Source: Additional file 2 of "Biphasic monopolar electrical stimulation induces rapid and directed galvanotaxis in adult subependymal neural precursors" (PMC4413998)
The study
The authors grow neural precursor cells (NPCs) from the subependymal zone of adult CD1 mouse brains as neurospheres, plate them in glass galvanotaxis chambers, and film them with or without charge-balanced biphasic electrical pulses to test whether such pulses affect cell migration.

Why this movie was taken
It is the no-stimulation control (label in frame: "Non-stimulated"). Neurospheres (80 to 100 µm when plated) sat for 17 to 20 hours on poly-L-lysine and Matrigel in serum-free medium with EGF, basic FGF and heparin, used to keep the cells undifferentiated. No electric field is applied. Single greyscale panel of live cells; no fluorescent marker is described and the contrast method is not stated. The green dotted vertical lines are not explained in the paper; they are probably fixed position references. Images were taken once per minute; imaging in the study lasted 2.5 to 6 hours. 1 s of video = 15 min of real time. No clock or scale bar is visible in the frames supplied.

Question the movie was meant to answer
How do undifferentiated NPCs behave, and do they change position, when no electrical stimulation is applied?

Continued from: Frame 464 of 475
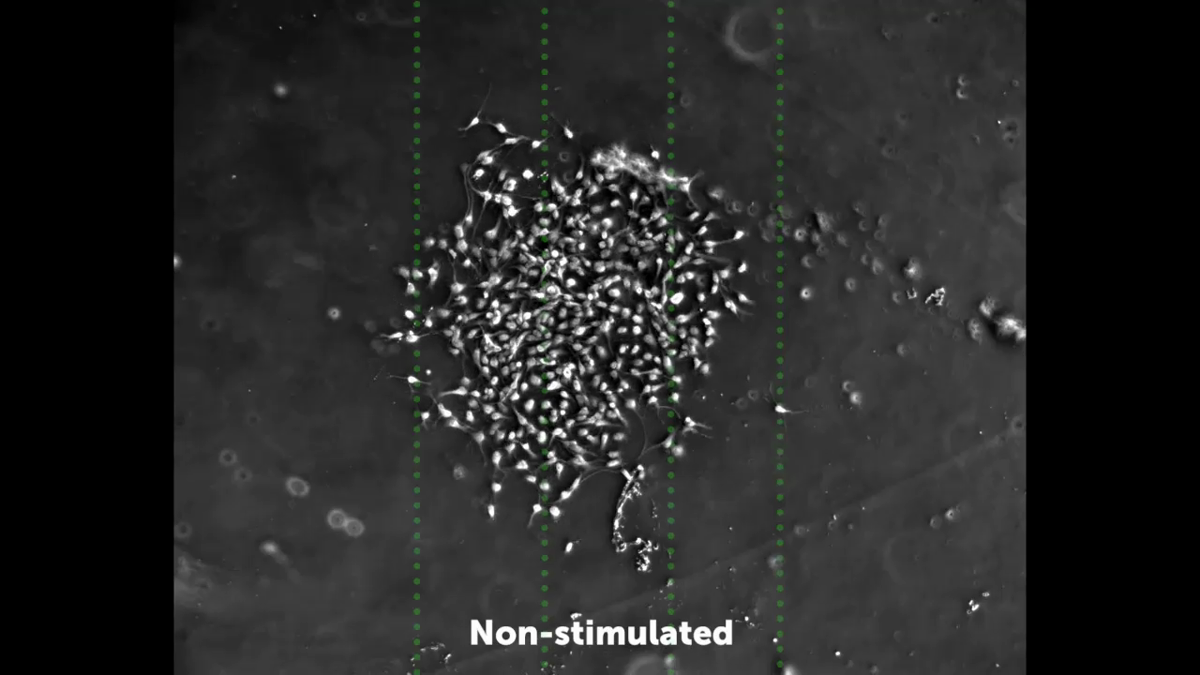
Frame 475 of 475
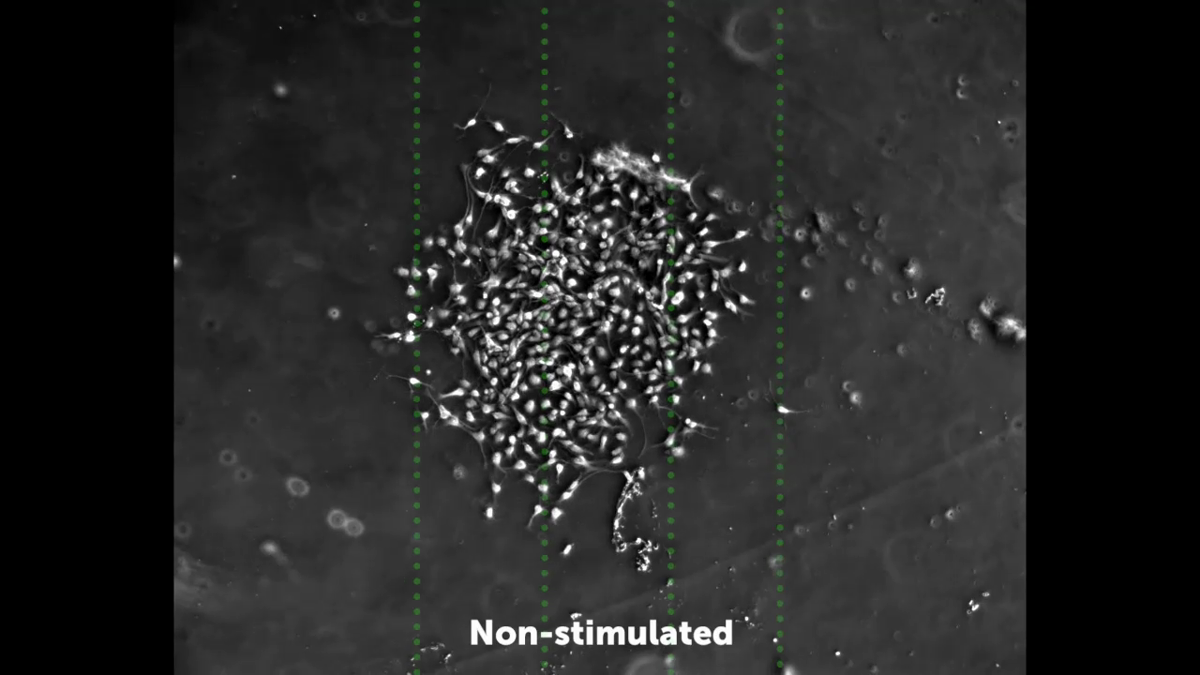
The precursors took only small steps in these last five or six minutes, each setting its own course. The isolated cell's body edged a fraction of its length away from the colony, along the process it had lengthened, continuing the slow turn it made after its pause. The left-flank cell slid slightly farther back toward the colony with its process still pointing outward, while the small cell below the colony crept a little farther away. The cell beside the upper debris kept its fine leading process but barely moved.

The right-flank cell is still one elongated body, so late mitosis looks less likely; partial respreading after a long rounding fits better.

Over the whole film, these precursors protrude, pull, pause and retreat without a field, so they are motile. Their steps differ in direction, yet together they carried the rim outward on every side, to about one sixth farther from the centre, while the colony's centre moved by no more than about half a body length. That fits undirected dispersal into free space, although cell tracking would be needed to exclude a weak bias.

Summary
Adult precursors first anchor to the coated floor, then move individually: a process extends and attaches, and actomyosin contraction probably draws the body after it. At 30 frames per second the film covers about 4 h; each image is held for about two frames, which fits one image per minute. About eight minutes appear to be missing between frames 361 and 362, so later times are slightly too short.

At the start most cells were compact, in a flattened colony. The outermost cell had advanced a body length by 15 min and two by 35 min. Between about 70 and 130 min, two cells beyond the upper rim drew together, overlapped, and separated with their order reversed: the follower slid past the leader along its own long process. An isolated cell ran about four body lengths between 60 and 155 min, paused, then turned slowly away from the colony behind a new side process. The steadiest mover was a small cell that left the lower rim and travelled about ten body lengths over the film. By 2.5 h many cells were tapered or branched.

From about 70 min the colony spread gradually. By the end its rim lay about one sixth farther out and its area was roughly a quarter larger, while its centre hardly moved.

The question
Without stimulation, the precursors are motile. They probe, advance, retreat, pause, pass one another and exchange neighbours, and the population spreads outward without shifting as a whole. Frames 1 and 475 show this best: the left, right, upper and lower rims all moved outward, by similar amounts on opposite sides. Frames 140, 292 and 362 show that the spreading was gradual, with individual cells taking different headings. Pooled over the colony, the cells' movements cancel almost completely along both axes. The same measure in the study's BPMP-pulse movie shows a large shift toward the cathode, so a strong bias would have been visible here. Earlier work with the same kind of cells also found slow, undirected migration without a field (PMC3166127).

The movie answers the question clearly for local movement and the lack of a shared direction, but only partly overall. It shows one colony without a full set of cell tracks or a scale bar, so I cannot give speeds in micrometres or exclude a weak bias. No marker confirms that the cells stayed undifferentiated, and the film alone cannot show how they respond to pulses.

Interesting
1. Cells became more tapered and branched over the film (frames 1, 292, 475). This could be matrix spreading, a migratory state or early differentiation despite EGF and FGF. In earlier work precursors kept nestin through filming in this medium (PMC3166127), which favours the first two. The shape change is clear, its meaning is not. Staining for nestin, Sox2, doublecortin and GFAP at several times would help.

2. The small lower cell and the isolated cell made long runs with little or no cell contact, the first of them beside a strand of debris, whereas the upper pair passed each other (frames 172 to 263) and then took separate courses. Persistence may be intrinsic, and contact need not reset polarity: the follower kept its outward heading throughout, while the leader turned back. I am confident of the behaviour, but these are few cells. Tracking sparse and dense cultures, with N-cadherin blocked, would test it.

3. An oval area with a smooth, curved border took shape at the lower rim from about frame 263, was enclosed by frame 320 and partly broke up after 362, leaving one curved edge at the end. It could be open space edged by tensioned processes, a poorly adhesive patch, or one very flat cell. I cannot tell which. Membrane and nuclear labels, laminin staining and laser cutting of the border would distinguish them.

4. A right-flank cell rounded up for about 40 min, blebbed for a few minutes (frames 422 to 428) and became one tapered body again. Failed or hidden division, or loss and recovery of adhesion, could explain it. A DNA label would decide.

